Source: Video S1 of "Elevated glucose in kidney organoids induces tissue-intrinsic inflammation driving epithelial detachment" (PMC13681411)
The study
The authors grow kidney organoids from human pluripotent stem cells in standard medium (11 mM glucose), switch them on days 18-21 to media with different glucose concentrations for six days, and examine the organoids' structure, survival and gene expression.

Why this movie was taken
To follow one and the same living organoid over the treatment. The cells are WTC11 iPS cells whose own PODXL (podocalyxin, strongly expressed in organoid podocytes) is tagged with GFP. Left: PODXL-GFP fluorescence (green), printed scale bar 25 µm. Right: phase contrast, printed scale bar 100 µm. Each image is described as a single optical section (20x). According to the caption, the first frame is before treatment, the second 3 h after, then one every 24 h from day 1 to day 6; no clock is printed. Organoids were filmed in 11 or 33 mM glucose; the concentration is not printed here. It is probably 33 mM, but this is unsure. The white arrowhead was added by the authors.

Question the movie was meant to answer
Do the distribution of PODXL-GFP cells and the shape of the organoid change over six days in this medium, and if so, when and where?

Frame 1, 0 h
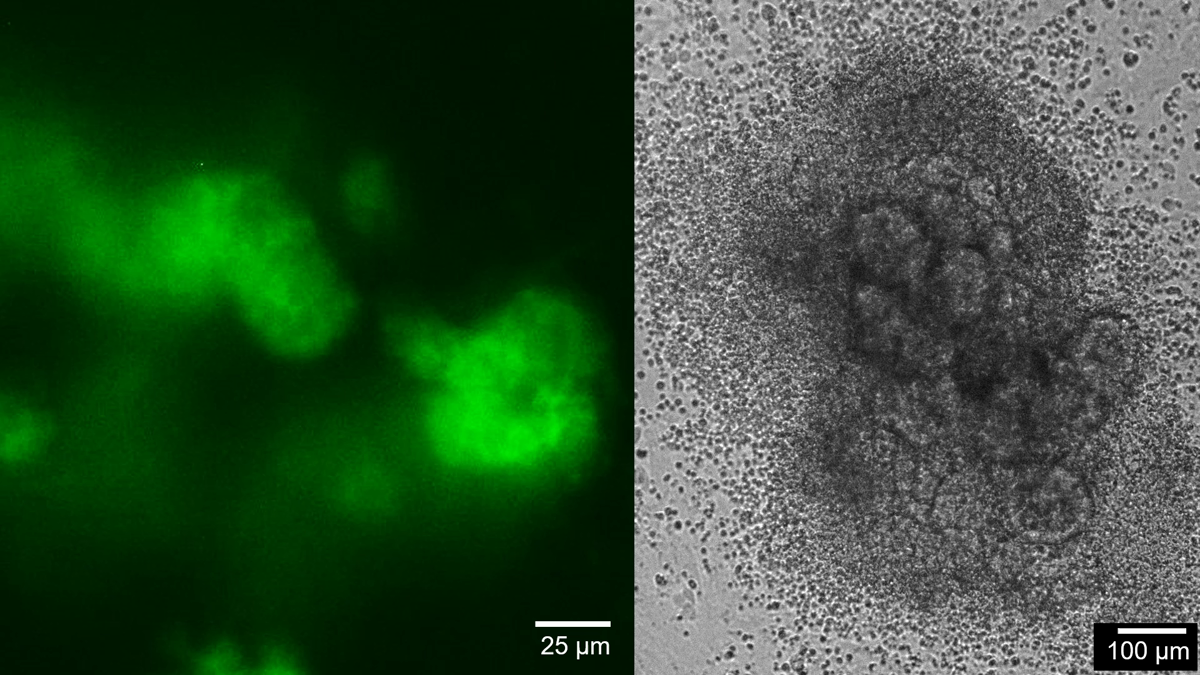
This kidney organoid is a self-organised piece of nephron-like tissue. From other work, iPS-derived organoids contain podocyte clusters joined to tubule-like segments, set among stromal cells and lacking a perfused blood supply, so glucose reaches the cells by diffusion from the medium. Podocytes coat their apical surface with podocalyxin, a heavily sialylated protein whose negative charge repels neighbouring membranes and which links to actin through ezrin and NHERF adaptors. Because the endogenous protein carries the GFP, its signal reports where PODXL-rich cells, mostly podocytes, lie. The experiment asks whether six days in the test medium alters those cells or the tissue around them.

Before treatment, the podocytes sit in compact, well-bounded groups. One strongly labelled, lobed cluster, roughly 50-60 µm across, encloses a dimmer pocket, and an elongated cluster lies nearby. Fainter, blurred patches probably come from cells at other depths, so a dim patch need not mean low PODXL. In phase contrast, several rounded bodies with smooth rims bulge from the dense core; they could be glomerulus-like clusters or tubules, which phase alone cannot separate. Many loose round cells or fragments already surround the organoid, so their presence later cannot by itself be blamed on glucose.

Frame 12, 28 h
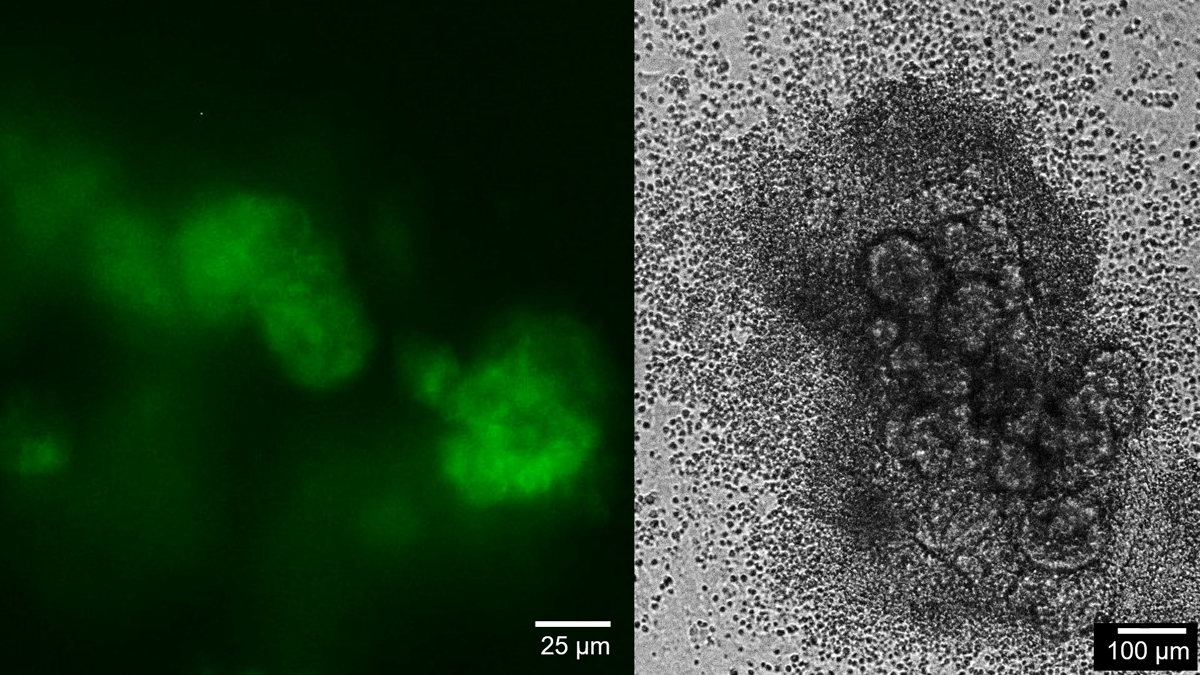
The podocytes still hold together soon after the medium change. By the caption's order this second picture is the 3 h one, so it probably shows hours, not a day, of treatment. The surrounding loose cells also keep their arrangement better than between any later pictures, which fits a short gap. The lobed and elongated clusters keep their size, outline and spacing, so the cell-cell and matrix contacts that bind them seem intact, and no labelled specks lie outside them. The small group beside the lobed cluster looks more distinct, and the elongated cluster resolves into separate lobes. Slight remodelling could do this, but so could a small change in focal depth.

PODXL-GFP is about a third dimmer in every large cluster. Podocytes could be clearing podocalyxin from their surface, but a similar drop across sharp and blurred groups, with the background lower too, fits exposure, bleaching or focus better, so this is not evidence of podocyte loss.

In phase contrast, the rounded bodies have sharper rims, probably through focus. The core has not collapsed or spread, which argues against immediate, widespread injury.

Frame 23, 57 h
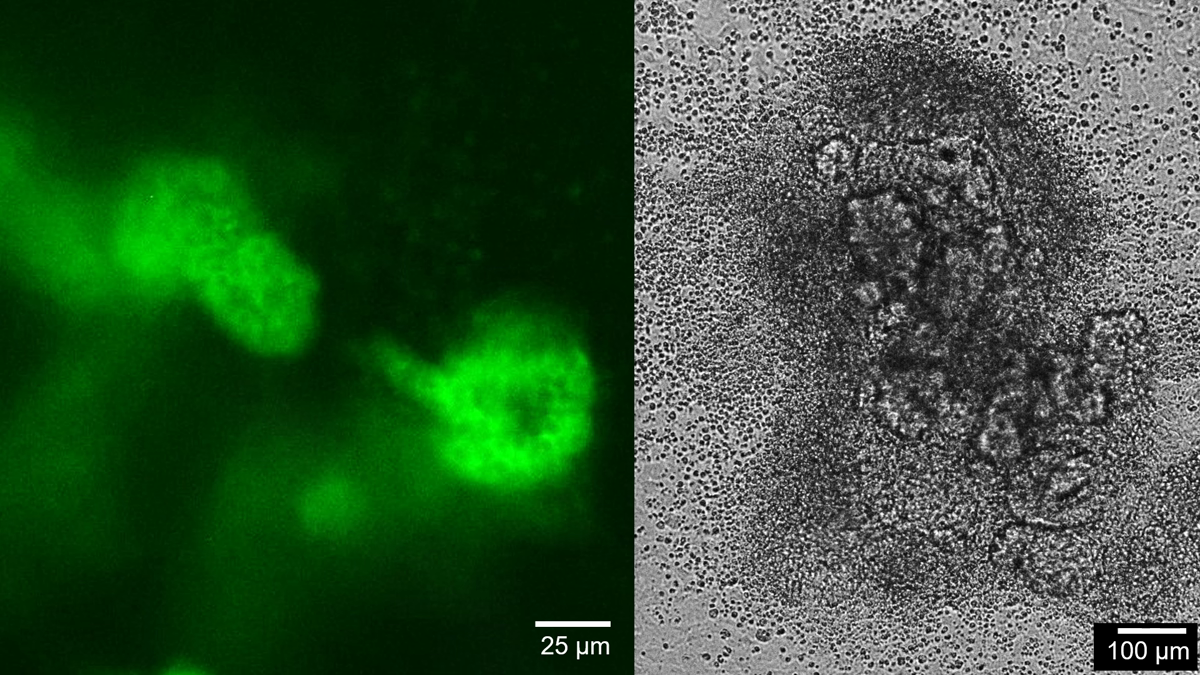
Podocalyxin-bearing material now appears outside the podocyte clusters for the first time. A sparse scatter of faint PODXL-GFP specks lies in the open area beyond the lobed cluster, where none was detectable in the first two pictures, even the equally bright first one. A few podocytes may have come loose, or their membrane may have been shed; a new focal plane could also reveal specks that were already there. By the caption's order this is about day 1.

Most podocytes remain in cohesive clusters while the tissue around them is remodelled. The elongated cluster has moved roughly 15 µm away from the lobed one, and the small group between them is now a tapered strand, about 25 µm long, joined to the lobed cluster. Shifting tissue may be stretching an existing connection, or a stalk may be coming into focus.

PODXL-GFP has brightened again in all main clusters, so the earlier dimming was not lasting podocyte loss. The label forms a mesh around darker spots, probably podocalyxin-rich membranes around cell bodies.

In phase contrast, the rounded bodies look ragged and granular. Their epithelia may be shedding cells, though focus may contribute, and glucose cannot be blamed without a control.

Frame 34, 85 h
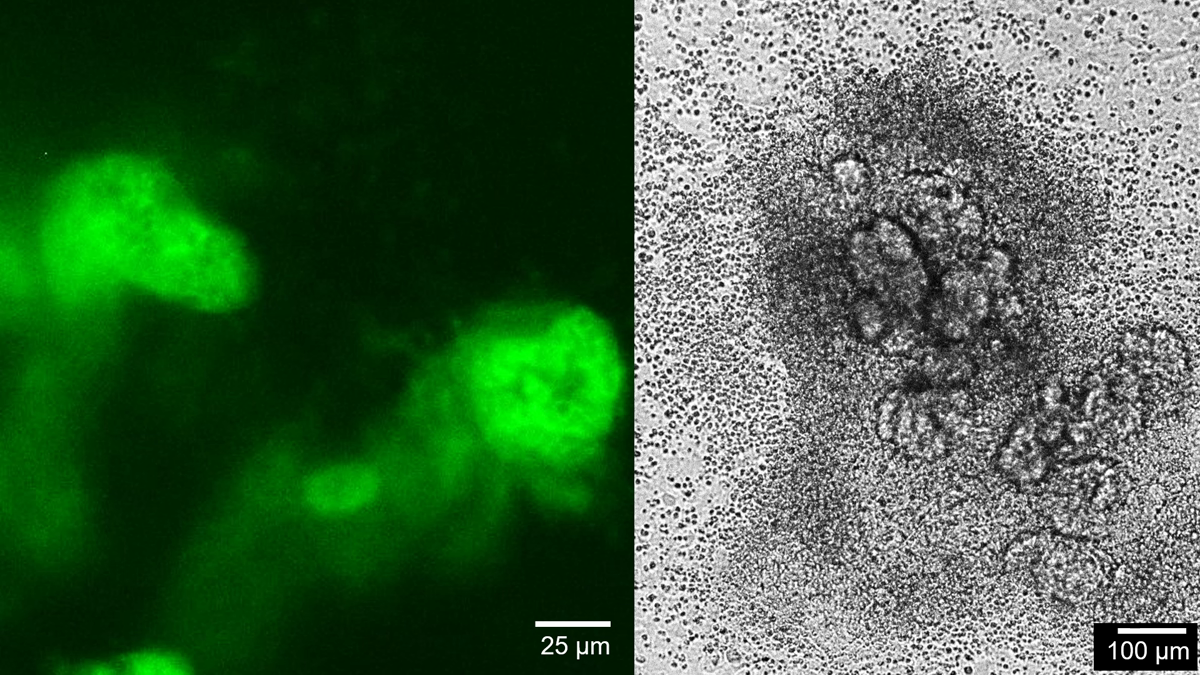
The podocyte groups are being carried apart while each stays cohesive. The lobed and elongated clusters have separated by about another 30 µm, centre to centre, yet both remain compact and strongly PODXL-GFP-positive, so most podocytes here are neither dispersing nor losing podocalyxin. Faint labelled specks persist in the open area between and beyond the clusters, so any release is slight but continues to be visible. By the caption's order this is about day 2.

The strand has largely gone, leaving faint wisps. It may have been stretched until it broke, retracted or left the focal plane. The lobed cluster's single dim pocket now looks like several smaller ones, perhaps because its cells rearranged or the section shifted.

In phase contrast, the dense core has opened: one group of rounded bodies is now separated from another by thinner, granular tissue, and the dense area has shrunk by roughly a sixth. Stromal cells there may be dying or spreading, or each group may be contracting on itself; the movie cannot distinguish these. Several bodies again have distinct, rounded rims, so their epithelia have not collapsed. Without a control, the separation cannot be assigned to glucose.

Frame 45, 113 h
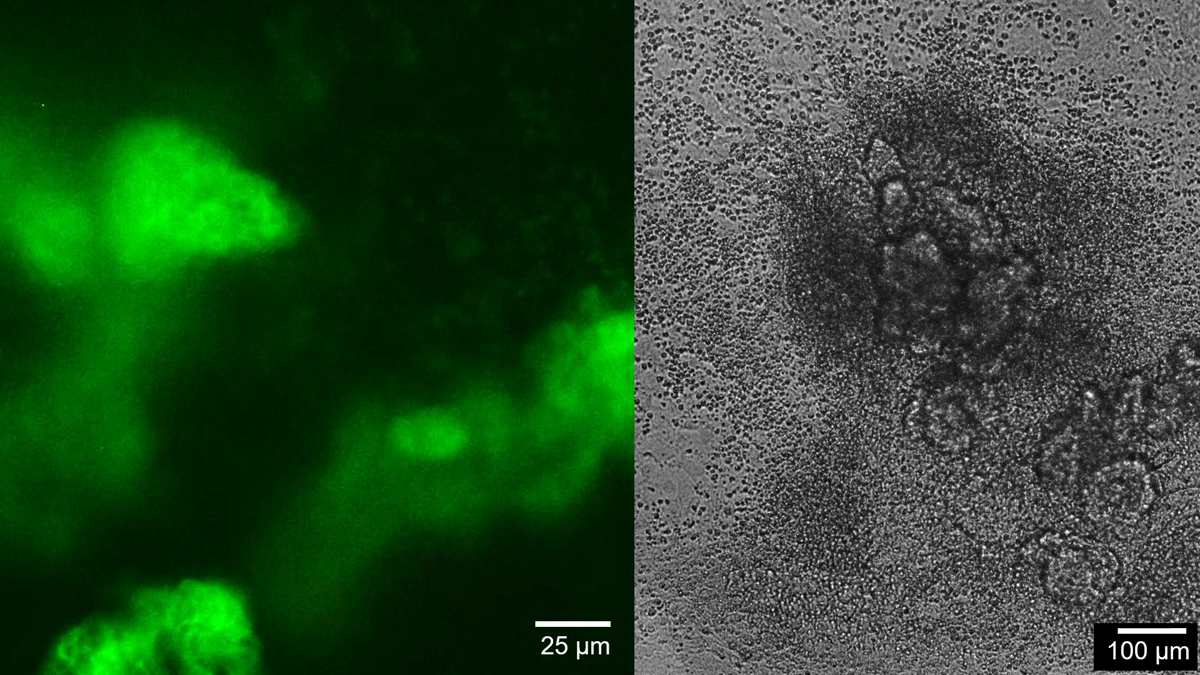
The podocyte clusters have almost stopped moving apart, but the tissue around them continues to thin and more labelled specks lie outside them. By the caption's order this is about day 3. The elongated cluster and the small oval group are only about 5 µm further apart once the shifted field is allowed for. The lobed cluster is cut by the field edge, so its reduced visible area is not podocyte loss. PODXL-GFP specks are more numerous than before and gather near the lobed cluster, which suggests, without proving it, that cells or membrane are leaving that group.

The elongated cluster has been remodelled from two broad lobes into a wedge with a narrow tip, where PODXL-GFP surrounds small dark spots. Its cells may be repacking within intact contacts, or the section may cross it at a different level. The lower cluster, now further into view, has a bright, folded mesh, consistent with podocalyxin-rich membranes.

In phase contrast, the dense area has shrunk by about a quarter, although illumination also changed. Stromal cells may be dying, spreading or detaching. The lower bodies keep clear scalloped rims, and one looks ring-like, so these epithelia seem to persist.

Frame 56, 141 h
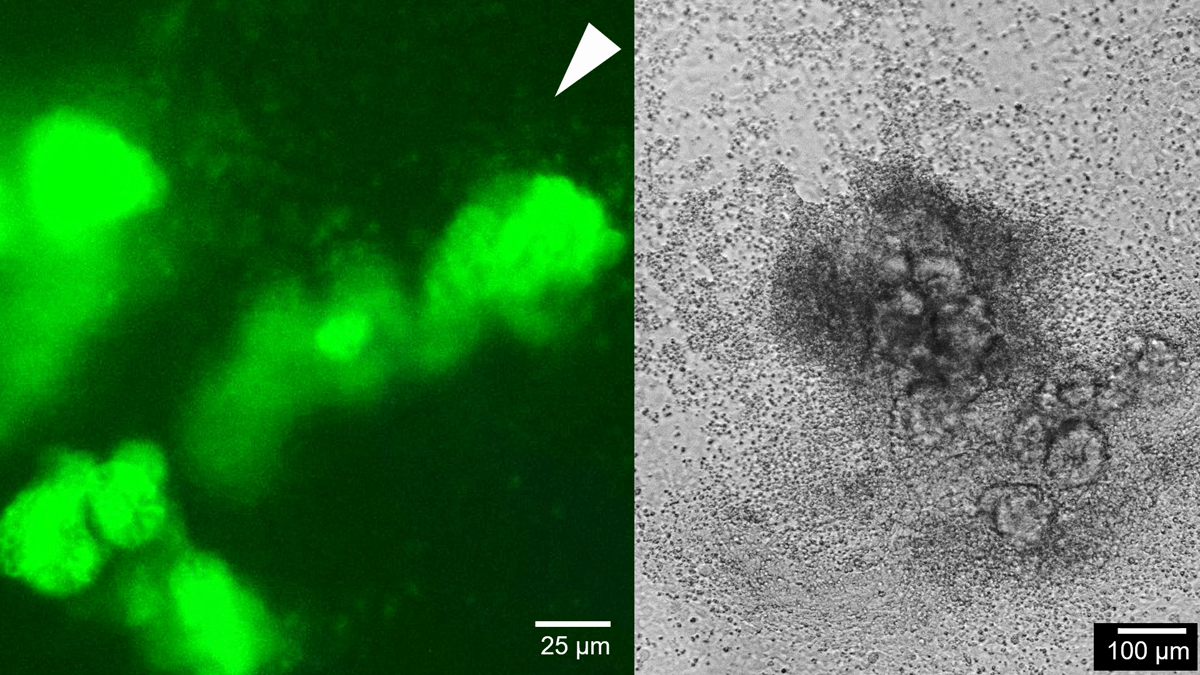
The organoid is now shortening along its long axis. In phase contrast, the edge of the dense core and the farthest rounded bodies lie closer together, reducing the span between them by about a quarter, which a repositioned field cannot do. The wedge-shaped and lower podocyte clusters also lie roughly 40 µm closer together. The wedge and the lobed cluster, back in full view, are not closer than they were before the lobed cluster was cut off, so this is not a simple reversal of their separation. Contractile stroma losing its grip on the substrate would fit, as would loss of tissue at the edge. The surrounding loose cells have thinned, through detachment or perhaps medium exchange. By the caption's order this is about day 4.

The podocytes remain mostly in cohesive groups: the wedge looks blunter, the small oval group rounder, and the lower cluster shows distinct lobes. PODXL-GFP looks much stronger, but the background has risen too and the clusters saturate, so this is not evidence of more podocalyxin. The arrowhead points toward a faintly speckled area; the specks, scattered labelled cells or debris, have increased again. The rounded bodies look smaller but keep their rims, so their epithelia persist. Without a control, glucose cannot be assigned as the cause.

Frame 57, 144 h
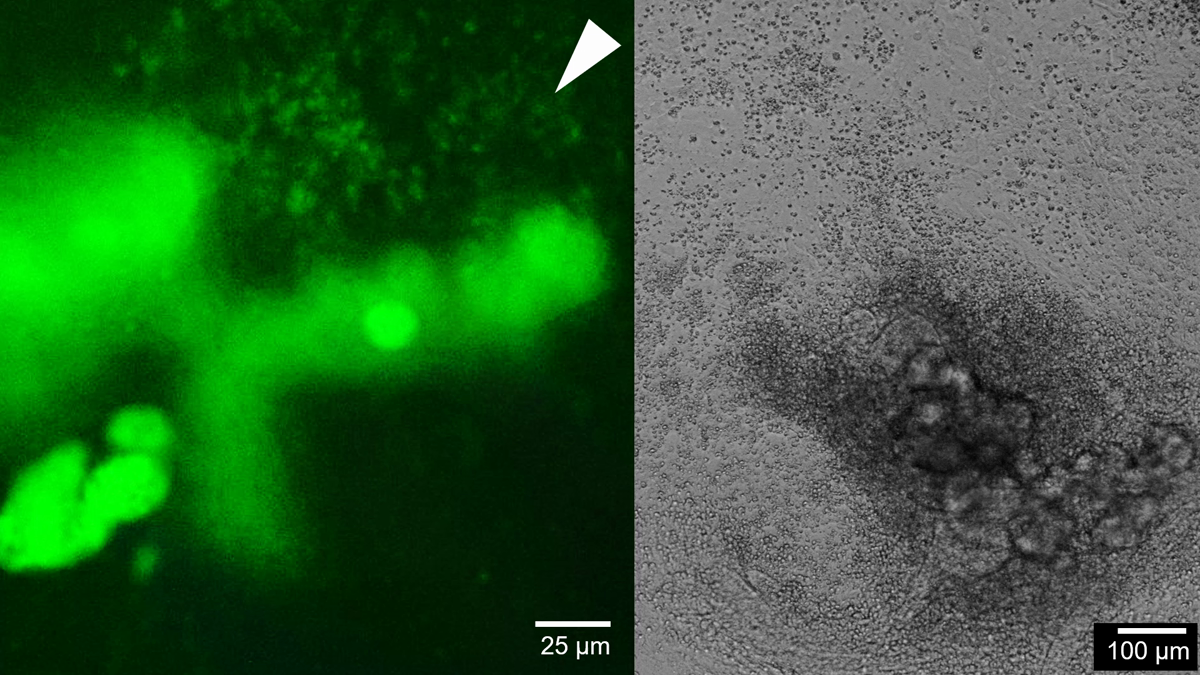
The organoid now has abundant PODXL-GFP outside its cohesive podocyte clusters. The faint specks of earlier pictures have become a bright, crowded scatter beyond the clusters, toward the arrowhead, while the background has fallen. Most specks are about as wide as the spacing between cell bodies inside the clusters, so single detached podocytes or small clumps fit at least as well as fragments or shed membrane. The authors report that PODXL-positive cells in detached areas of their organoids have intact nuclei and ZO-1 at the membrane, which also favours whole cells, though this view shows no nuclei. Focus has shifted, blurring the wedge and the row beside it, which may exaggerate the change.

Dispersal is only partial. The lobed lower cluster stays bright, though one lobe looks rounded and nearly pinched off. Its neighbour is no longer distinct, through loss or a different section.

In phase contrast, the core and the other bodies have crowded together, shortening their span by about another fifth. The dense area has not shrunk with it, so contraction or folding fits better than further tissue loss. The ring-like body is no longer clear.

By the caption's order this is day 5 or 6, at least a day after the previous picture. Without the control, glucose remains unproven.

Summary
A kidney organoid holds podocyte clusters and tubule-like epithelia in a stromal bed, fed by diffusion. In organoids from related work, PODXL-positive cells cluster tightly at the ends of tubules (PMC4620584). PODXL-GFP reports podocalyxin-rich cells, mostly podocytes. The label times are not real times: the movie holds seven still pictures. By the caption's order the first six are probably pre-treatment, 3 h and days 1, 2, 3 and 4, and the last day 5 or 6; one of the eight described is missing.

At 0 h the podocytes form compact groups among rounded bodies. In the second picture (labelled 28 h, probably 3 h) they keep their arrangement, and a general dimming later reverses. At 57 h (about day 1) a few faint labelled specks first appear outside the clusters. From 57 to 85 h the lobed and elongated clusters move apart, a strand between them appears and largely fades, and the core opens. At 113 h this movement has nearly paused, but dense tissue continues to thin and specks increase. At 141 h the organoid shortens and loose cells thin out. In the last picture a bright scatter of PODXL-GFP lies outside the clusters, and the core and other bodies crowd together.

Most podocytes stayed in cohesive groups, with dispersal starting faintly and becoming conspicuous late. Tissue contraction, loss of adhesion and cell death could all contribute. The movie shows none of these mechanisms directly, and changing focus and field limit comparison.

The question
Yes, both change, but the movie answers only partly. Scattered PODXL-GFP is absent in the first two pictures, faint from 57 h (about day 1), denser at 113 and 141 h, and prominent only in the last picture, mostly beyond the remaining clusters, toward the arrowhead. The clusters' spacing changes by 57-85 h, although most podocytes remain grouped. Organoid shape changes visibly by 85 h, when the core opens; the dense area thins further at 113 h, and the tissue shortens and crowds together in the last two pictures. Single optical sections cannot separate true redistribution from cells entering or leaving focus, and brightness is not comparable where clusters saturate. The paper's other movie shows ring-shaped labelled cells gathering beside a cluster from its day-1 picture, most clearly by day 4, but its glucose concentration is not printed either, so it cannot serve as a control here. This one organoid, with its medium unconfirmed, cannot show that glucose caused the changes.

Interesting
1. The late specks may be podocytes, small clumps, fragments or shed membrane. They are about one cell-spacing wide, and the authors report intact nuclei in detached PODXL-positive cells, so whole cells are plausible. By the fluorescence bar, cell bodies inside the clusters lie only about 4-5 µm apart, closer than I would expect for podocytes, and both views are described as 20x with bars differing about fourfold in scale, so the micrometre distances may be too small. Moderate confidence in cells; check the calibration, then stain nuclei, WT1, membrane and cleaved caspase-3.

2. The organoid opens, then shortens, and faint specks appear before the core visibly opens, so a few podocytes may loosen early while the main scatter follows the shape change. I am fairly sure of the shape change, unsure of the cause. Image 3D stacks at short intervals, inhibit myosin, and include 11 mM and osmotic (mannitol) controls.

3. A small PODXL-GFP-positive oval group, nearly twice as long as wide at 113 h, becomes compact and round in the last two pictures, while one lobe of the lower cluster looks nearly pinched off. Podocytes may round up as coherent groups before detaching, or the section may have shifted. Low confidence; track nuclei in 3D with a junction reporter and a viability dye.

